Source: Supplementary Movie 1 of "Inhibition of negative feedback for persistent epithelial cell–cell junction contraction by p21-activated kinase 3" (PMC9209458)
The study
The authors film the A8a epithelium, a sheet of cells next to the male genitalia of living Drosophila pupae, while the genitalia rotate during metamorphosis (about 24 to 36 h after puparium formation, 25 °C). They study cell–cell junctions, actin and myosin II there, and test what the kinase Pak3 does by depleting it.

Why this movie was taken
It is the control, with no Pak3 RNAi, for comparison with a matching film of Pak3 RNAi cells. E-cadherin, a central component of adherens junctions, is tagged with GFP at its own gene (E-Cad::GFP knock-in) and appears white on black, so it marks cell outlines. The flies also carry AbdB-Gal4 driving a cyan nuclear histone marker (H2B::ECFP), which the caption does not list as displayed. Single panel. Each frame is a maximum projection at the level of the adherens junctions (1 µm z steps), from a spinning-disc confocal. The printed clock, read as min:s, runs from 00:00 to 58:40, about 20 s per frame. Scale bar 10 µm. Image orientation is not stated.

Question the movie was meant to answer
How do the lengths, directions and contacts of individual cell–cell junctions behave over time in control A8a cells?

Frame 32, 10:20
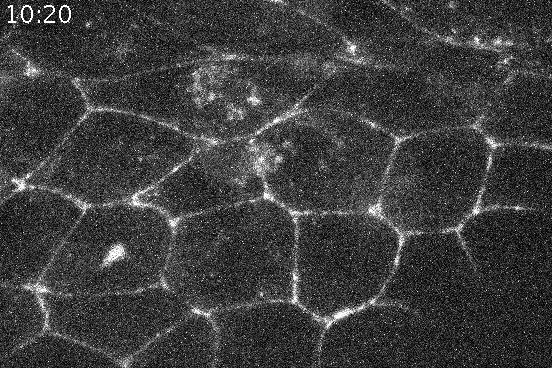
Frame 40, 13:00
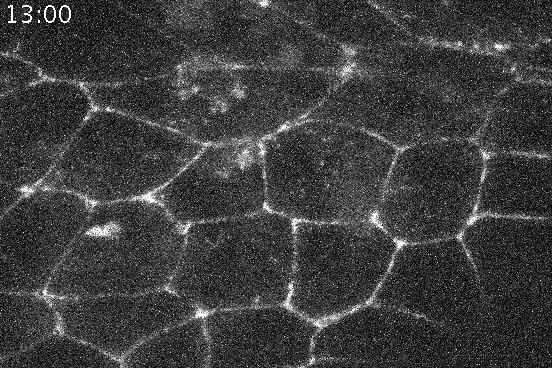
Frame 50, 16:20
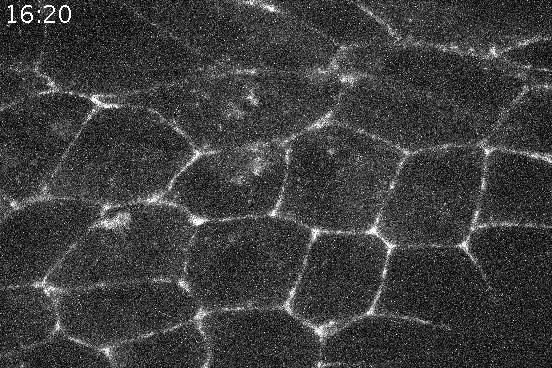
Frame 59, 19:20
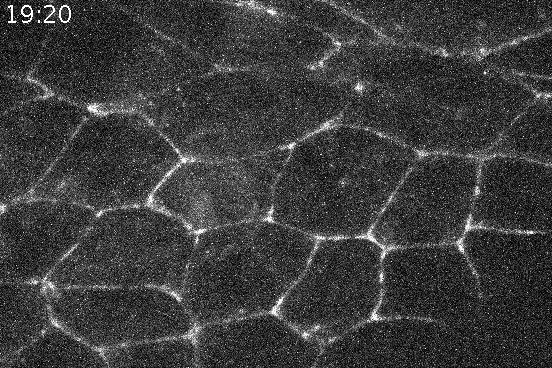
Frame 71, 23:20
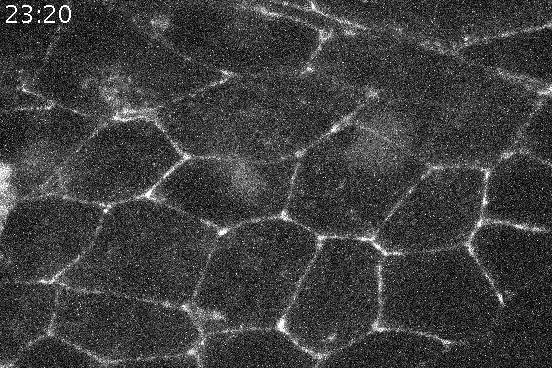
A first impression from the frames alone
A single persisting junction turns by roughly 50° and more than doubles in length without changing partners. Seen: this border leans slightly left at 00:00–10:00 (about 6 µm), passes upright near 16:20, then leans right and lengthens almost continuously to about 15 µm at 58:40. Angles and lengths are approximate readings. The notes record fragments of this tilt but not its hour-long, largely one-way course. The next border to the right also leans over and lengthens, though it fluctuates more. Inference: some junctions may act as passive rotating struts that absorb tissue shear, so tissue turning need not come from exchanges alone.

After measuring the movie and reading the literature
A lasting cell border tilts and lengthens
In a fly tissue that circles the developing genitalia, one border between the same two cells tilts by about 40 to 50 degrees and lengthens over an hour while a border next to it shrinks away; whether it is carried along passively could not be shown.

What was not shown comes first. The idea that this border is a passive strut carried by tissue shear needs the surrounding cells, without the two that form the border, to predict its turn. They do not: three neighbours predict 1 degree where 39 were observed, and 16 where 32 were observed at 30 min. A five-cell fit that includes the two cells predicts 36 degrees, but that is partly circular, and across nine borders predicted and observed turns do not agree (r = -0.1 and -0.68). The three-cell test is weak, so I call the idea undecided rather than refuted. No myosin or tension was recorded, and the Pak3 RNAi films could not be scored.

What is seen is solid. The border between the small central cell and the granular cell separates the same two cells through all 177 frames. It goes from 16 degrees left of vertical at 10:00 to 35 degrees right at 58:40, and from 5.8 to 15.2 µm. Frame 31 flatters this: from first to last ten frames the change is 40 degrees and 1.7-fold. The course is episodic, with most turning done by 30 min and most lengthening later. The last few micrometres rest on a faint corner.

It is not unique, and not general. Of 11 borders traced around it, 5 turn clockwise by 40 degrees or more, 3 by 19-26, 2 hardly, and 1 the other way. Only 3 of 11 both turn that much and end at least 1.4 times longer. Since some borders hardly turn, rotation of the whole image is not the sole cause.

The likeliest reading is ordinary local rearrangement. Over the same hour the central cell loses its left neighbour, that border shrinking from 11.7 µm to nothing, gains upper contact, and the granular cell elongates up and to the right. So the turn happens with an exchange next door, not instead of one. Cause is inferred.

In a control Lifeact film one border leans about 27 degrees without lengthening (by eye); in a short control film one swings both ways.

The paper counts borders that never shrink below 1.5 µm but, in Figs. 1 and 5, Supplementary Fig. 3 and the text read, does not follow their angle. Right-leaning borders are known to remodel here, and border rotation is known in the germ band. What remains new is one measured example in one animal.

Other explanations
1. Passive carriage by uniform patch deformation (20%). For: five-cell fit gives 27-33 degrees of clockwise patch turn, and it matches C-G. Against: the fit without C and G, the failed agreement across borders, and half of the lengthening unexplained.
2. Active extension of this border itself (10%). For: it lengthens more than either fit predicts. No myosin or tension channel, so untested.
3. Sample or camera rotation, or projection of a curved moving sheet (8%). Against rigid rotation as sole cause: other borders turn +1, +6 and -15 degrees. Curvature cannot be tested in maximum projections.
4. Mistaken cell identity (2%). Against: checks.

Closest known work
Nearest for the phenomenon: PMC11756375 (JCB 2025; passages read): in the fly germ band, borders systematically rotate and switch from elongating to contracting. Same: individual borders rotate. Differs: tissue, and here C-G lengthens while turning.
Nearest for the tissue: PMC4682055 (Sato 2015; passages read): right-oblique borders have more myosin and are the ones remodelled; cell shape stays left-right asymmetric. Differs: no hour-long track of one surviving border in the passages read.
PMC5516087 (2017 vertex model; passages read): elastic cell deformation with propagating remodelling.
PMC9940909 (eLife 2023; passages read): borders rotate with tissue vorticity in the germ band.
PMC5997448 (hindgut cell sliding; search abstract only; not opened).
Left as new: only the measured course of one surviving A8a border in one control animal, with G-R as a second example.

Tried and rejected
Image-correlation flow gave only 2-7 degrees of patch turn, which also speaks against passive carriage, but its tracks missed tracked cells by up to 30-40 px. Automatic tracing of Movies 1 and 2 gave no net turn (medians +2, +2 and -4 degrees) but missed the known C-G border, so its null does not count. Movie 2 attempts in checks (no output) and 35 (over-segmented) failed. B1-B2 dropped because the B1 label leaks. C-T and G-T are approximate late because the T label leaks. My first version of this report credited patch deformation with most of the turn; a check does not support that and it is withdrawn.

